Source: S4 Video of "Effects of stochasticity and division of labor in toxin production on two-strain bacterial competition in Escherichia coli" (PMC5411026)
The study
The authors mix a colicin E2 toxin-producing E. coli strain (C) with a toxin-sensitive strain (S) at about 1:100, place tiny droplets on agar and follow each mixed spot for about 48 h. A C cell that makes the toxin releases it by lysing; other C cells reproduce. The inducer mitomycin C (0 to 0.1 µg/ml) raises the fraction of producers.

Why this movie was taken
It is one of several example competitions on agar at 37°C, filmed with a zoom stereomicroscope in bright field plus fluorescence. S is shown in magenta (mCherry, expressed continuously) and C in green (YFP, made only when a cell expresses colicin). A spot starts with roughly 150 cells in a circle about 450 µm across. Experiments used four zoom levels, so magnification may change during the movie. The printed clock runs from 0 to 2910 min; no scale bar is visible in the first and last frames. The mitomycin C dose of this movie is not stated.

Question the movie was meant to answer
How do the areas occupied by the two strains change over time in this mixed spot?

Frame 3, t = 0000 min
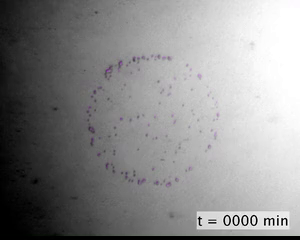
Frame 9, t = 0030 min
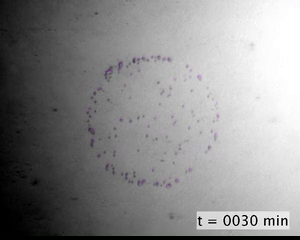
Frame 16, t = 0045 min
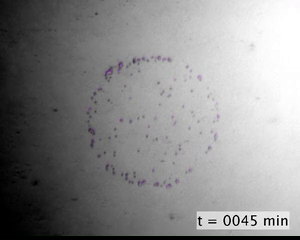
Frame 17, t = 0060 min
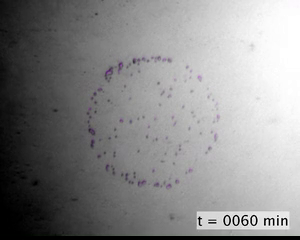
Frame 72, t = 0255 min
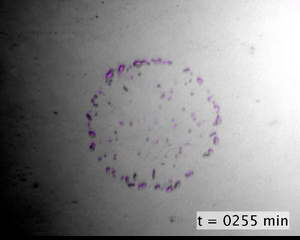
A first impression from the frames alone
Growth arrest runs from the centre outward far more slowly than a small protein should diffuse. Notes measured maximum darkness near the centre at about 100 min, between centre and rim at about 140 min, and on much of the rim at 165-240 min, over a radius of about 225 µm. Established physics: a protein of roughly 60-70 kDa moving freely in dilute agar should cross that distance in minutes, not one to two hours (my order-of-magnitude estimate). So a single burst spreading freely from an inner C cell does not simply explain the order. Possible explanations: toxin accumulating through several releases, uptake by S receptors slowing the front, dose-dependent delay before arrest, or rim cells being less exposed or physiologically different. If uptake matters, S density would set the speed of killing.

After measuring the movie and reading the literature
Growth stops outward from an inner toxin cell
In one spot of sensitive bacteria, microcolonies stopped growing first around an inner toxin-making cell that faded at about 30–45 min and roughly an hour later near the rim, an order that freely spreading toxin plus a dose-dependent delay could explain as well as slowed spread.

No control for cause exists in these files: no S-only spot on mitomycin C, no purified toxin, no changed S density. What follows is an observed order with an inferred mechanism.

Sensitive microcolonies in this spot stop growing from the inside out. Of 102 tracked founders, 74 have a clear break in growth, at median 101, 120, 150 and 169 min from centre to rim (rho 0.51; 0.56 after removing size and position in the uneven light). The choice of break criterion hardly matters (0.45–0.53). It is a gradient, not a sharp front: 28 founders, 19 of them among the 57 at the rim, show no clear break by 300 min.

One founder of 102 fades early, between 30 and 45 min, at the inner position where the paper's S2F circles a C cell in this same spot. Distance to it predicts late growth (0.61) better than 99% of random points, but only marginally better than the geometric centre (0.46; difference interval 0.00–0.33), and break times cannot separate the two (0.53 vs 0.51). The founder next to it fades after 90 min, so a second release there is possible. The founder at the other marked C position keeps darkening.

Other movies give mixed support. In S1 late slowing follows marked C cells (0.60 vs 0.11 for the centre; 0 of 1000 random sets as good) and one of three marked cells fades, but break times alone are weak. S2 is no better than chance. In S3 only 2 of 111 founders break. Over three movies 2 of 6 marked C cells fade early.

The reader's physics holds for arrival: minutes for fast diffusion. It does not follow that a free burst fails. One burst at 37 min with a threshold on accumulated exposure and a 65–90 min delay fits equally well for D from 2.5 to 50 um²/s. That fit only matches a straight line (error 30 min against 37 with no position effect) and predicts the nearest founders too late. So slowed spread by receptor uptake is neither shown nor excluded.

The paper gives the cause in words and says colicin diffuses easily over 100–400 um; Figs 1, S2, S3, S4 and S6 do not plot arrest time against distance. Weber 2014 holds the same distance logic. What is left is per-founder timing in one spot: a modest new case of a known kind.

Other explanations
(1) Several releases. For: S2F marks a second C cell at the lower rim and says both produce toxin immediately; nearest-of-two distance fits breaks slightly better (0.58 vs 0.53); the founder beside the central C cell fades after 90 min, which could be a second C-type lysis or the closest S cell dying. Against: the founder at the lower-rim mark keeps darkening (1.15 early, 1.37 late); that cell alone predicts late growth poorly (0.19). About 50% as a contributor, compatible with the dose reading. (2) Uptake by S receptors slows spread. For: D_eff 2.6 um²/s is below the order of 10 um²/s Weber 2014 uses. Against: D_eff mixes spread with killing delay; D is not identifiable. About 15%. (3) Rim cells differ. For: rim founders are larger (rho 0.48) and the fitted origin is close to the geometric centre. Against: order persists inside 0.85R and after removing size; absent in S3; off-centre in S1. About 15% as the main cause. (4) Mitomycin C alone. Against: the S1 and S3 rows in S2 Fig are also at 0.01 ug/ml without this order. About 3%; S-only control missing. (5) Drift, focus, illumination. Against: same pipeline gives no order in S3; x/y partialled out. About 3%.

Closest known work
Nearest: PMC4032534 (Weber 2014, opened, passages), same lab, colicin E2: D of order 1e-7 cm²/s, diffusion taken as much faster than division, quasi-stationary exponential profile, uptake by S cells mentioned, inhibition zones of 100–400 um radius around toxic C cells. Same: distance-dependent arrest at this scale. Left as new: per-founder arrest times around an identified fading C cell, in one spot. PMC7372221 (Granato 2020, opened, passages): time-lapse of cells at set distances from a colicin E8 colony, response set by distance and hours of inflow, attributed to toxin diffusion; differs in having a whole colony as source and self-lysing responders. PMC7055308 (opened, passages): lysis 70–150 min after mitomycin C, amount vs timing; no spatial arrest times. PMC4353708, PMC5292716, PMC4161892: abstracts only.

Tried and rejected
Time of peak darkness gives the same order (medians 120/150/180/255 min, rho 0.49) but is cut off at 285 min. Size and illumination as causes: rejected by partial correlation. Marked pair of C cells in the main movie is not better than chance (10% of random pairs as good, late growth 0.45 vs 0.47 for the centre); the central one alone is (0.65%). Estimating D from the front: not identifiable. Generalising that marked C cells fade: fails, 2 of 6. First peak list held left-side noise and was replaced.

